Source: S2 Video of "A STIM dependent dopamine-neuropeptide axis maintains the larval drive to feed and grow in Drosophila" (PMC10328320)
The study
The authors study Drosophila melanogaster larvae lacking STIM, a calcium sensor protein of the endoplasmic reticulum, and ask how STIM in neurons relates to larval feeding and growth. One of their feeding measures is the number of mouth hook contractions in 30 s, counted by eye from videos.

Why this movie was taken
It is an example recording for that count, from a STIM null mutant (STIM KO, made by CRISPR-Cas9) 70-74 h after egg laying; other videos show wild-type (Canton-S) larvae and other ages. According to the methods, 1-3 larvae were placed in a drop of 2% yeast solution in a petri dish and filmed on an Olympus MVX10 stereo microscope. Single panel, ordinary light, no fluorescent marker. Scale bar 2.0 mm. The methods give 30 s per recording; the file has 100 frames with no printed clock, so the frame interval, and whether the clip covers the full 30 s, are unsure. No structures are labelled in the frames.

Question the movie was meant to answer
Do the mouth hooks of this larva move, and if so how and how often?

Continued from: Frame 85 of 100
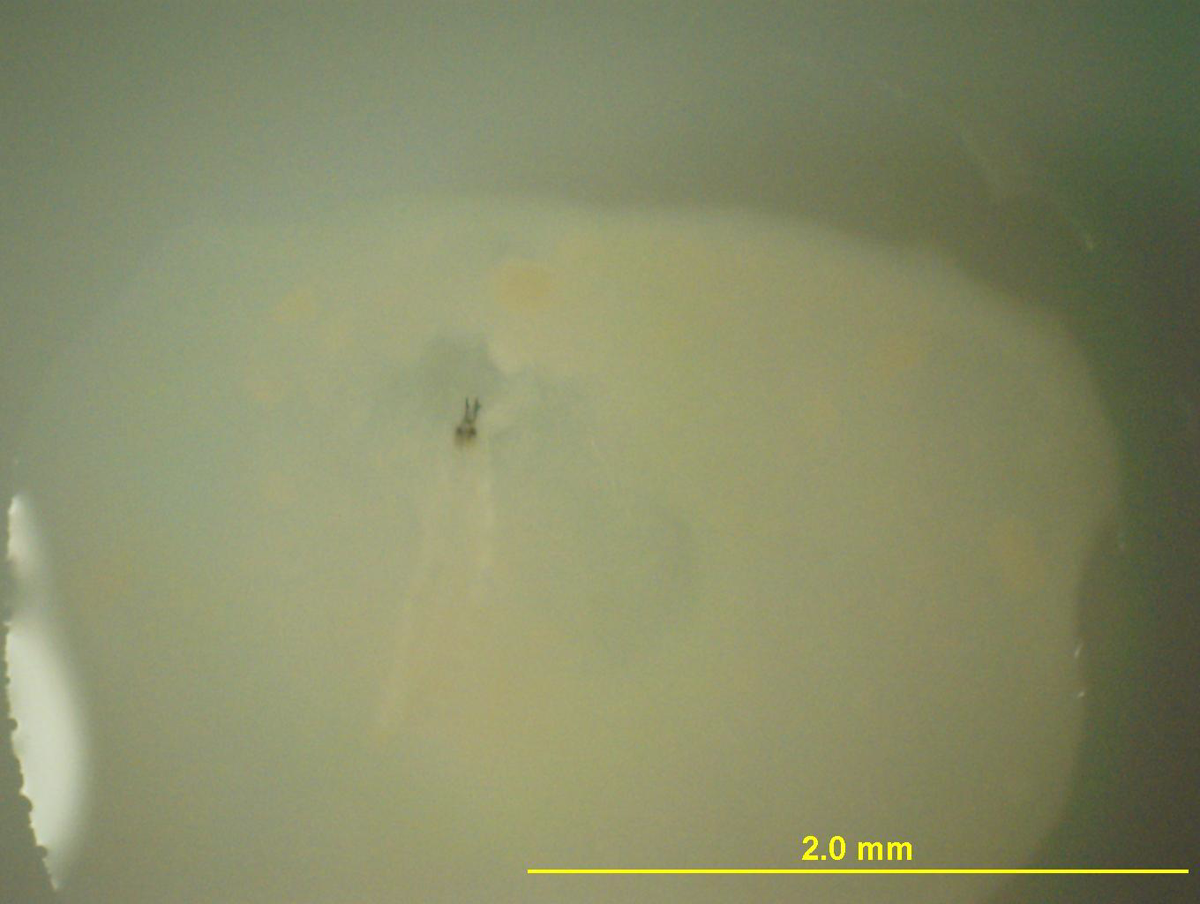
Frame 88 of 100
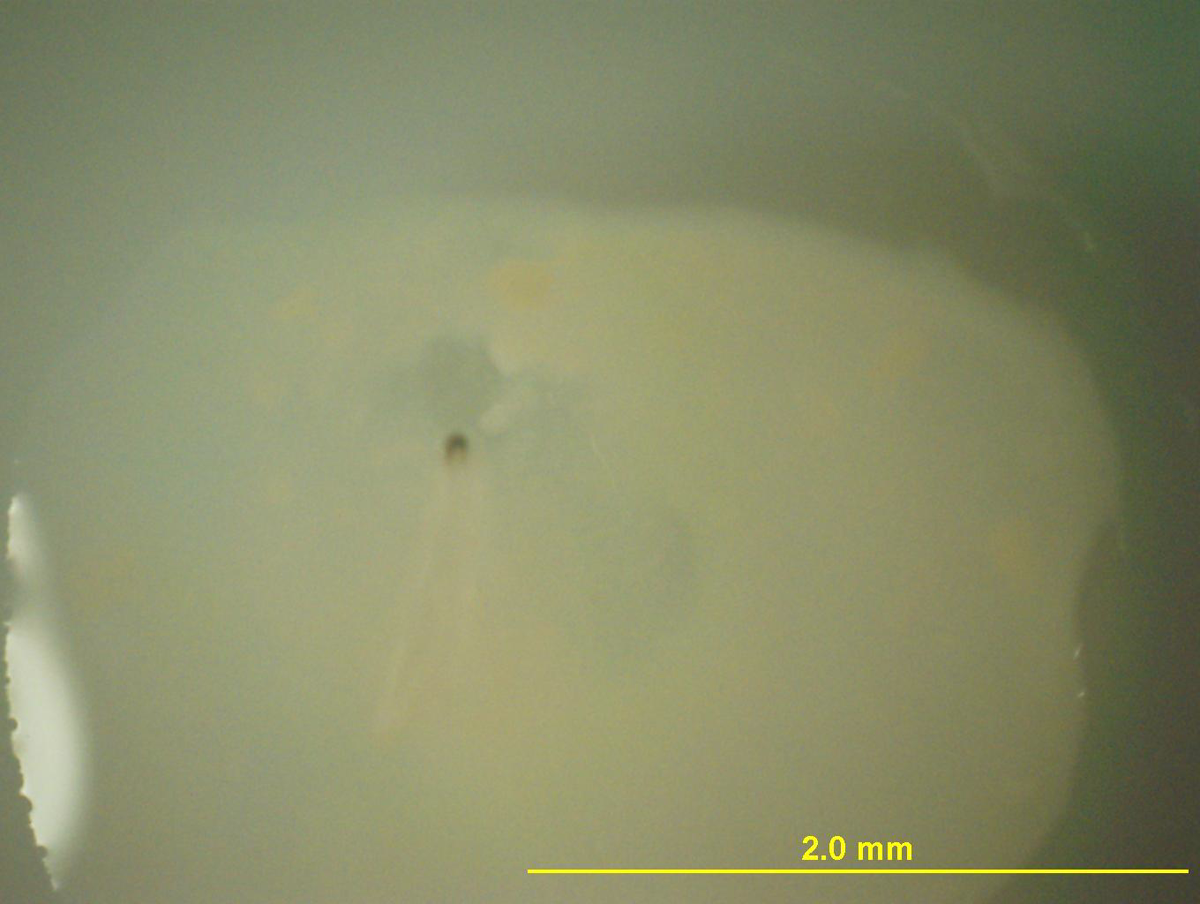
The STIM null larva folds its hooks and completes its ninth stroke, ending with the head withdrawn. Between frames 85 and 86 the rear of the skeleton slides back about another 0.05 mm while its visible length falls from about 0.15 to 0.12 mm. By frame 87 the skeleton has nearly stopped and the splayed tips have closed into the compact arch. Depressor muscles therefore probably joined a retraction already under way, as in stroke four. This favours one stroke across frames 82 to 87, though a missed closure near frame 85 remains possible.

The hooks pull back past a pale lobe beside the clump, which stands out more once they fold. Raking may have drawn yeast toward the mouth, or the retreating head may simply have uncovered it; ingestion is not visible.

By frame 88 the hooks stay folded and the skeleton barely moves, so a short rest begins. The count is at least nine closures, the last two only about 6 frames apart, so short cycles still occur late in the clip.

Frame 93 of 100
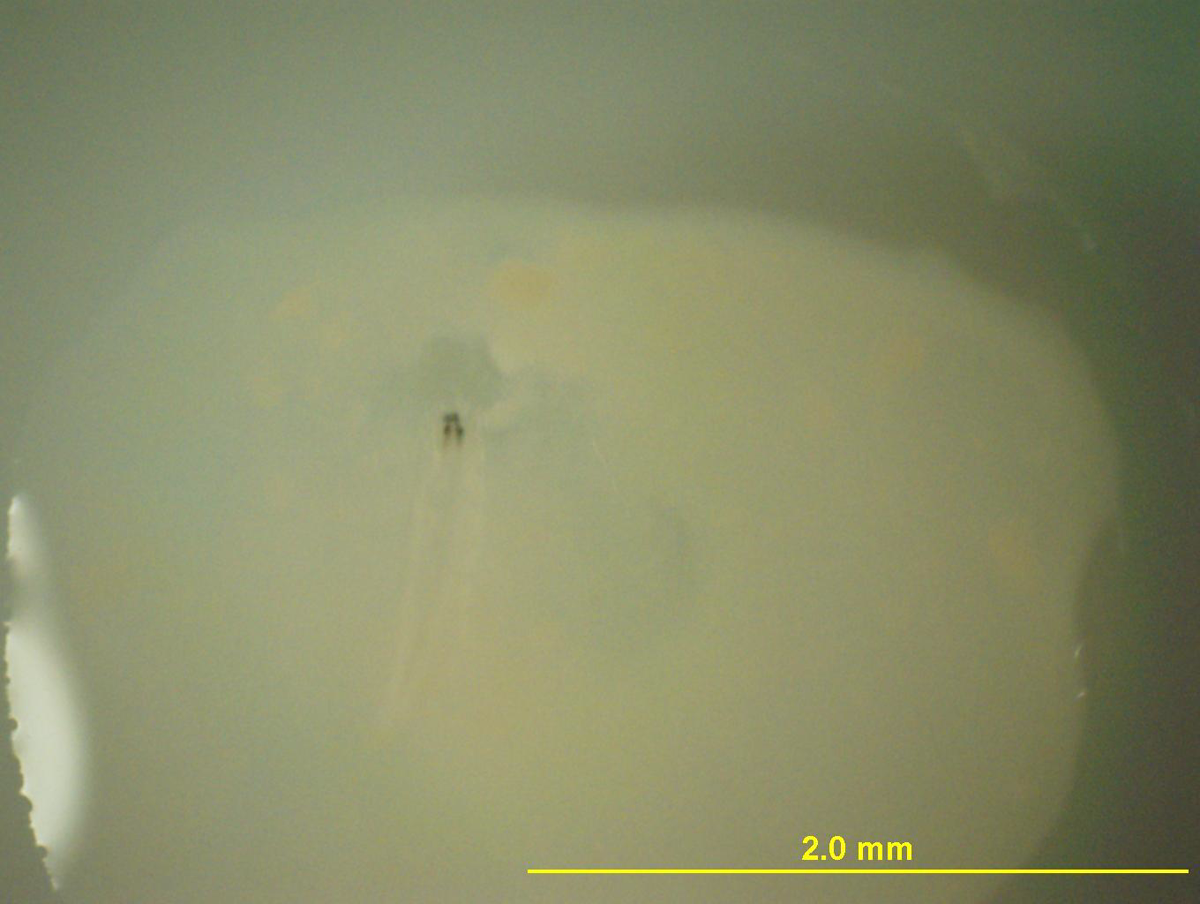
The STIM null larva rests its hooks for about five frames after the ninth stroke, re-extends its head, then appears to start a tenth. From frame 88 to 90 the still-folded skeleton creeps about 0.04 mm forward and then holds nearly still through frame 92. The pale flanking lines lengthen while the visible rear of the trunk stays put, so body-wall muscles are probably re-extending the anterior body while the hook muscles are quiet, as in the rest before stroke five.

By frame 93 the arch has separated into paired front and rear dark parts, and the tips move about 0.02 mm forward with little change at the skeleton's rear. This matches the first sign of stroke five, so hook elevation probably leads again after a rest, although sharper focus may exaggerate the change. The opening comes about 11 frames after the last, so the larva still mixes short cycles with rests. The count remains at least nine closures.

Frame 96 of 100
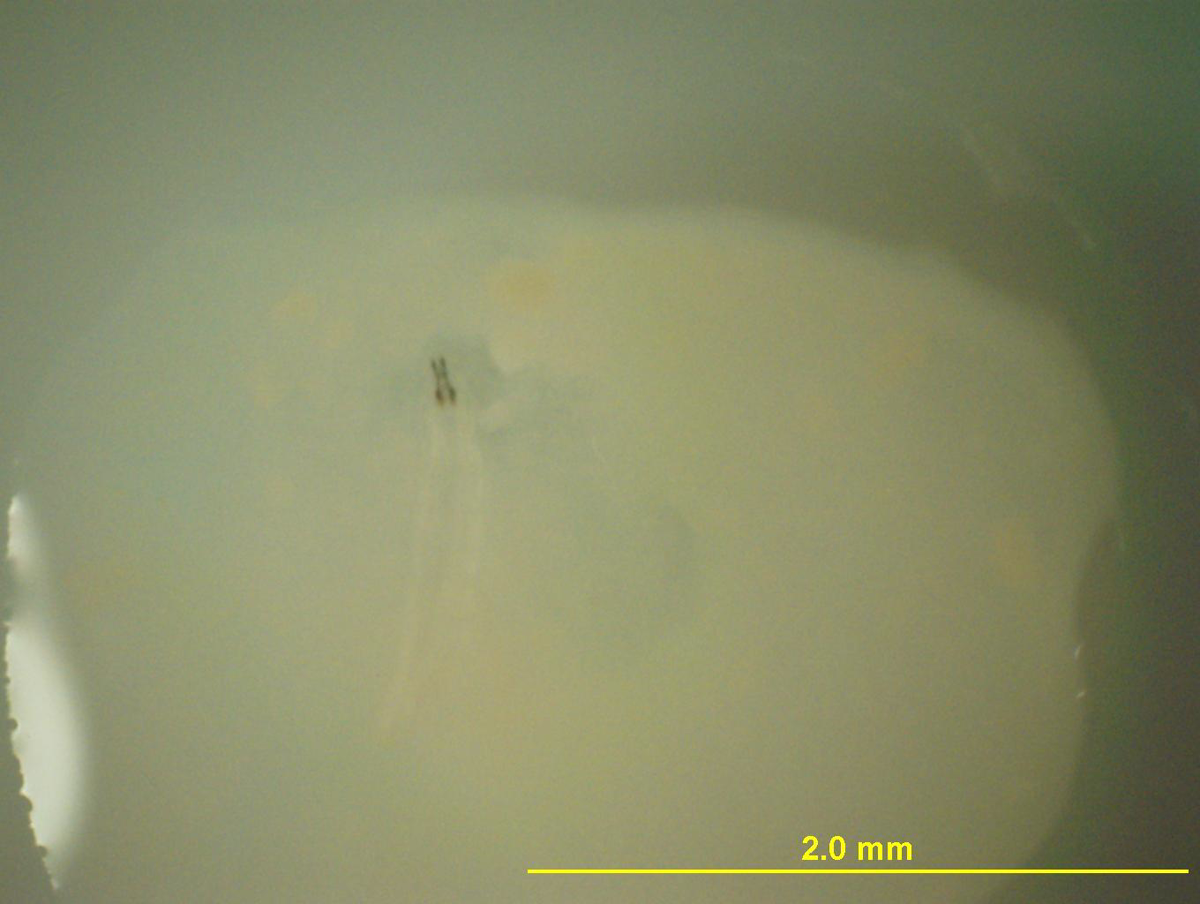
The STIM null larva carries its tenth stroke into a full reach, confirming that frame 93 showed real hook elevation rather than just sharper focus. By frame 94 the tips move about 0.06 mm forward while the skeleton's rear stays put. The whole skeleton then advances roughly 0.1 mm at nearly fixed length by frame 96, faster in the first interval than the second. Strokes two, five and eight also followed rests and ran in this order, so hook elevators probably lead protractors and body wall reliably when the circuit restarts.

The skeleton tilts some 10 to 15 degrees away from the clump as it advances, and the pale flanking lines extend with it while the visible rear of the trunk holds still. One-sided body-wall contraction is therefore probably steering the reach. The tips enter the side of the murky patch facing away from the clump, again following strokes five and eight.

The hooks remain out, so the count stays at a minimum of nine closures.

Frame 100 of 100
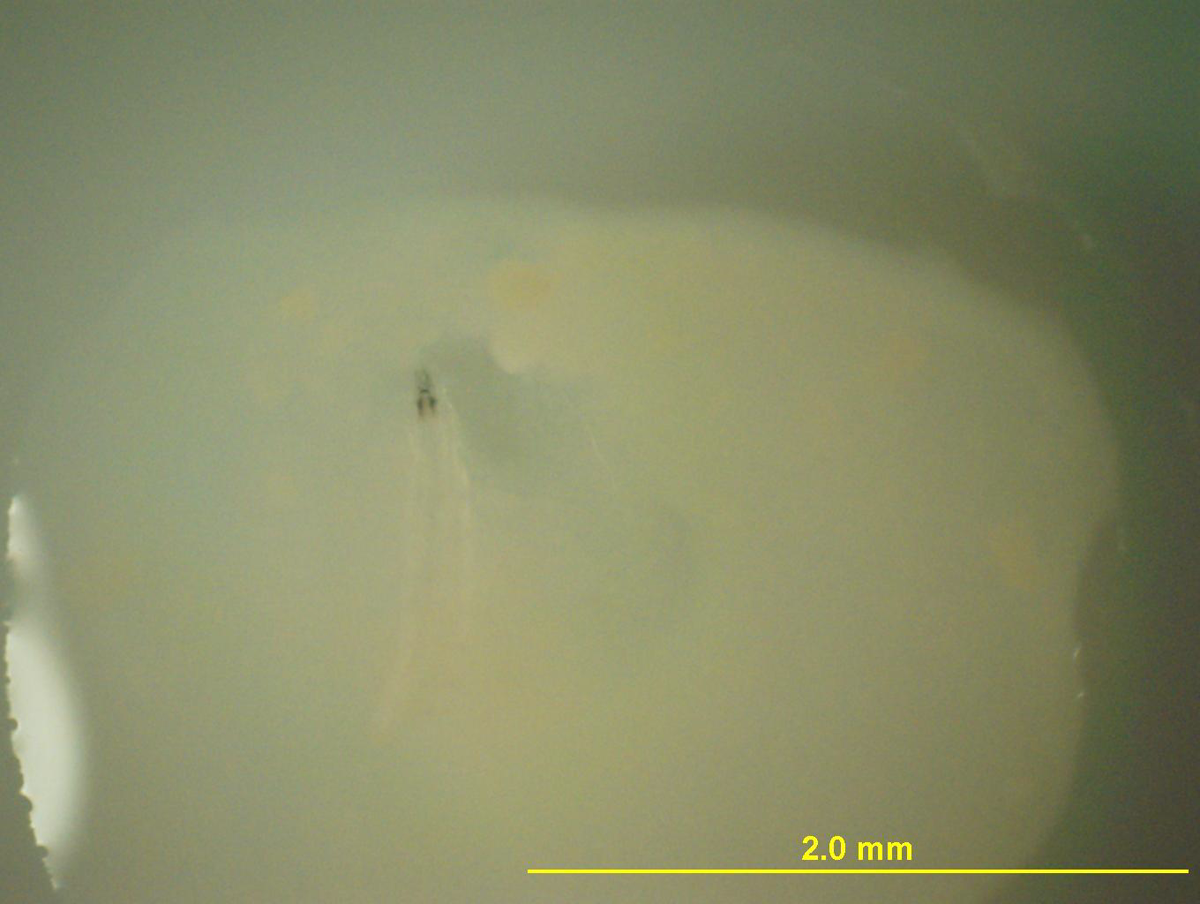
The STIM null larva closes its tenth stroke near full reach, then opens its hooks for an eleventh as the clip ends. The skeleton gains about 0.02 mm more by frame 97. The hooks fold into the compact arch within the next interval, and most of the retraction follows by frame 99. Depression leads here, as in strokes three and five.

By frame 100 the tips stand about 0.05 mm farther forward while the rear barely shifts, so elevators lead again. The head swings about 0.05 mm away from the clump, probably through one-sided body-wall contraction. In this one interval the murky fluid, which had kept nearly the same extent since early in the clip, spreads along the clump side of the head and the pale lobe vanishes. The lobe was therefore probably loose yeast, swept away by the head or by flow. Such a large step may also mean the last interval is longer than the others, so a stroke could be hidden in it. Ingestion remains unseen.

The final count is at least ten closures, or about 20 per minute if the clip spans 30 s. STIM is therefore not essential for generating this rhythm; whether its loss slows it requires the matched wild-type count.

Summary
A feeding Drosophila larva combines two movements: hook muscles raise and lower the tanned mouth hooks, while protractors, retractors and body-wall muscles carry the head out and back. In larvae generally, motor neurons of the subesophageal zone drive the hooks and a central rhythm generator there times them (PMC4529123). This STIM null larva ran that program from start to end of the clip. The hooks first opened by frame 3 and closed by frame 8. Further closures came by about frames 18, 25, 34, 50, 59, 68, 81, 87 and 98, and an eleventh opening had begun at frame 100. Quick cycles alternated with rests of several frames, the longest from about frame 35 to 42. After rests the hooks opened before the head reached out about 0.1 mm. The visible rear of the trunk stayed put while the front lengthened, shortened and bent, so the larva fed in place. A murky zone ahead of the head, probably thinned yeast, kept nearly the same size until it spread abruptly in the last frame; swallowing was never visible. If the clip spans 30 s, one frame is about 0.3 s.

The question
Yes, the hooks move: they swing out as two prongs and fold back into an arch, usually with head extension and retraction. Open hooks show at frames 32, 85 and 100, folded hooks at frames 1 and 60. I saw at least ten closures, 6 to 16 frames apart and about 10 on average. That is roughly 20 per minute only if the clip spans 30 s. The 100-frame wild-type clip of the same age shows about 20 cycles, roughly 5 frames apart, so this mutant made about half as many strokes if both clips share a frame interval. The same 30 s assumption would give that wild-type larva about 40 per minute, whereas means of 77 to 141 per minute are reported for younger larvae on yeast-coated agar (PMC8293711), so the clips may be shorter than 30 s. "Whether" and "how" are answered clearly, "how often" only relative to the wild-type clip. One larva of each kind cannot prove a deficit.

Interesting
1. The larva mixes quick cycles with rests, and its quickest openings, 5 frames apart, match the usual wild-type spacing. A lower count could therefore come largely from added rests rather than slower strokes. The pattern is fairly clear, but its link to STIM is unknown. Scoring stroke duration and rest separately in high-speed videos of mutant, wild-type and neuronally rescued larvae would test it.

2. Hook and head movements are loosely coupled. Stroke seven (frames 61-68) had almost no reach; closure preceded retraction in strokes three, five and ten but followed its start in strokes four and nine. This fits the separate nerves known for hook muscles (maxillary) and head-tilting protractors (prothoracic accessory; PMC4529123). I am moderately sure, since head tilt changes apparent hook length. Side-view filming with recordings from both nerves would test it.

3. Strokes two, five, eight and ten reached away from the pale clump while the trunk stayed anchored. The larva may be steering toward fresh yeast, but the places it raked looked no clearer afterward, and chance or a turning habit could explain it; my confidence is low. Dyed yeast in defined patches would test steering, and dye in the gut would show whether strokes lead to ingestion.

